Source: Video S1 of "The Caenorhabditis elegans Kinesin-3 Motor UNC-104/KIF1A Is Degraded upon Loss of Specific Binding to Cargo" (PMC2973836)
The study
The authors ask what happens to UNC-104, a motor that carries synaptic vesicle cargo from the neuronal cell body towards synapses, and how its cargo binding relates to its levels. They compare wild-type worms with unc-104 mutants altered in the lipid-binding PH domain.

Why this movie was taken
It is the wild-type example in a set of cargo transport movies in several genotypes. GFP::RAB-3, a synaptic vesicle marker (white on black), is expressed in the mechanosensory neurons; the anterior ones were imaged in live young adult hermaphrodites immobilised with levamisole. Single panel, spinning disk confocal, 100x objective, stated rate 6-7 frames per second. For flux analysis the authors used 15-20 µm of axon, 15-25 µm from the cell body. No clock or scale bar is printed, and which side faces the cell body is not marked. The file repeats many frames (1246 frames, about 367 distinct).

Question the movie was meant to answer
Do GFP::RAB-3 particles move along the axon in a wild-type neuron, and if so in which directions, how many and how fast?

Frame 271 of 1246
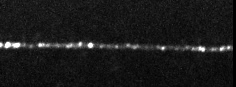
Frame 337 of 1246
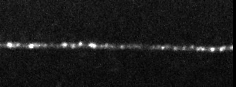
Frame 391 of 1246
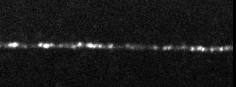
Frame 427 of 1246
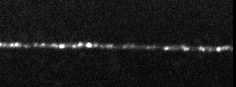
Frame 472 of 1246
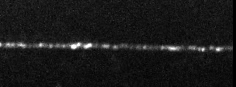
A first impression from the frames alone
One short stretch repeatedly catches cargo and is also where the suspected reversing particle comes to rest. Seen: cargo arriving from both sides meets here around 250-285. A companion of the bright carrier lingers near here around 391. Compact spots sit at nearly the same place around 472-534, 605-613, 676 and 712-748. The place is dim and diffuse around 769-890. The particle backing away from the fixed spot then settles there from about 1032 and stays close to it until the end. The notes describe these as separate events. Together they suggest a persistent address that empties and refills from both directions. Established: vesicles in worm axons can pause at microtubule ends or at local actin or tether sites. Inference: a fixed structure here captures carriers whichever way they were running. Crowding alone predicts shifting stop positions.

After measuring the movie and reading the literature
Vesicles reuse a stopping place along the axon
In one living worm axon, a few vesicles paused one after another within about half a micrometre of the same point, but at least as many ran straight past it and many other points along the axon did the same.

Tests against the strong claim come first. When every approach to a position is scored as stop or pass, this site gives 2 stops and 1 pass; 25 of 66 other positions have as many stops, and 14 stop cargo from both sides. Long pauses alone do not cluster. The idea of one special capturing stretch is therefore not supported.

What is seen is narrower. On a kymograph of the distinct frames, four clear arrivals in one axon halt at x = 36-42 px. A bright cluster comes from the right and pauses early (34-75). A particle from the left halts at about 215; one from the right joins it and one leaves to the right at about 290. Much later a particle that had run right reverses before the fixed spot, rests at x=53, and from 1015 stays at x=37-38 to the end. A second arrival from the left, at about 1012, is faint. The fixed spot does not drift. The place is near-empty twice, at about 300-345 and 915-1000, although a vesicle too dim to detect could remain.

Against these four stops stand at least four passes, read by eye. The bright carrier crosses at 373-391, the reversing particle itself had crossed at 694-712, and two streaks cross at 910-940 and 1120-1160. The spots between about 540 and 905 may be one jittering vesicle.

Pauses in general do recur. With tracks shifted at random, 94 recurring pairs are expected and 125 found (p about 0.005); without this site the excess persists (p 0.009). Occupancy maps of the middle and late movie agree (r=0.45), early and middle barely do (r=0.13). In mutant Video S2, four relocations seen by eye end on occupied places, which fits fixed sites or pile-up. Video S3 could not be tested.

The inference is an ordinary leaky pause site, such as a microtubule end, an actin patch or an organelle, with chance and pile-up on dim cargo as real rivals. Only RAB-3 is labelled, so cause and mechanism are untested.

The source paper measures flux, speed and pause definitions and shows stationary lines in Fig 4E, but the passages read do not map pause positions. Figs 1, 2, 6 and S2-S4 show other experiments. The nearest paper opened, PMC7873188, already reports worm vesicle precursors pausing at fixed microtubule-end sites in both directions, with about 73% passing through. What is left as new is one site's history of emptying and refilling in one axon.

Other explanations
A. Pile-up on a dim resident vesicle (about 0.2). For: residual at x=37 in 780-905; Video S2 cargo stops on occupied places. Against: near-empty just before 1015 (excess 10-16); a vesicle below detection is not excluded. 
B. Chance coincidence at this site (about 0.2). For: chosen after the fact; 25 of 66 other positions have as many stops; long pauses do not cluster; p 0.31 with persistent spots included. Against: axon-wide pair clustering p about 0.005, middle-late r=0.45. 
C. Head-on meeting of vesicles halts them, no fixed place (about 0.05). For: opposing arrivals meet at about 220-240 and perhaps 1012. Against: many crossings do not stop, the bright carrier's included. 
D. One continuous vesicle: excluded for the whole movie by seen arrivals and departures, possible for 540-905. 
E. Drift, repeats, bleaching: checked, not the cause.

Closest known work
PMC7873188 (opened by passages; Gramlich 2021), nearest: in C. elegans axons, synaptic vesicle precursors moving both ways pause at fixed microtubule-end sites; about 73% pass through in each direction, about 90% at random places; reversals are rare. It cites Yogev 2016 for most pauses being at microtubule tips. Same: worm, cargo class, fixed positions, both directions, frequent pass-through. Different: it cites earlier work in motor neurons, measures short pauses and leaves out sites already holding stalled vesicles. Left as new: only the emptying and refilling history of one site in one touch-neuron axon, without mechanism. 
PMC6823667 (opened by passages; review): cites Sood 2018 for stalling at actin-rich regions and at stationary cargo. Sood 2018 and Yogev 2016 were not found in searches and not read. 
PMC3554613 and PMC7360120 (search results only): SYD-2 and dense-core vesicle mobility; ELKS1 capture of Rab6 cargo at terminals; neither is about a shaft site.

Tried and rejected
Uniqueness of the site (rejected: clustering persists without it; stop counts not exceptional). Drift, repeats, bleaching. One continuous vesicle for the whole movie. Long-pause clustering (not significant). Early-middle occupancy match (r=0.13). Lateral position of stops (y 44.3-45.1 px, uninformative). Automated stops from the left at the site (none found).

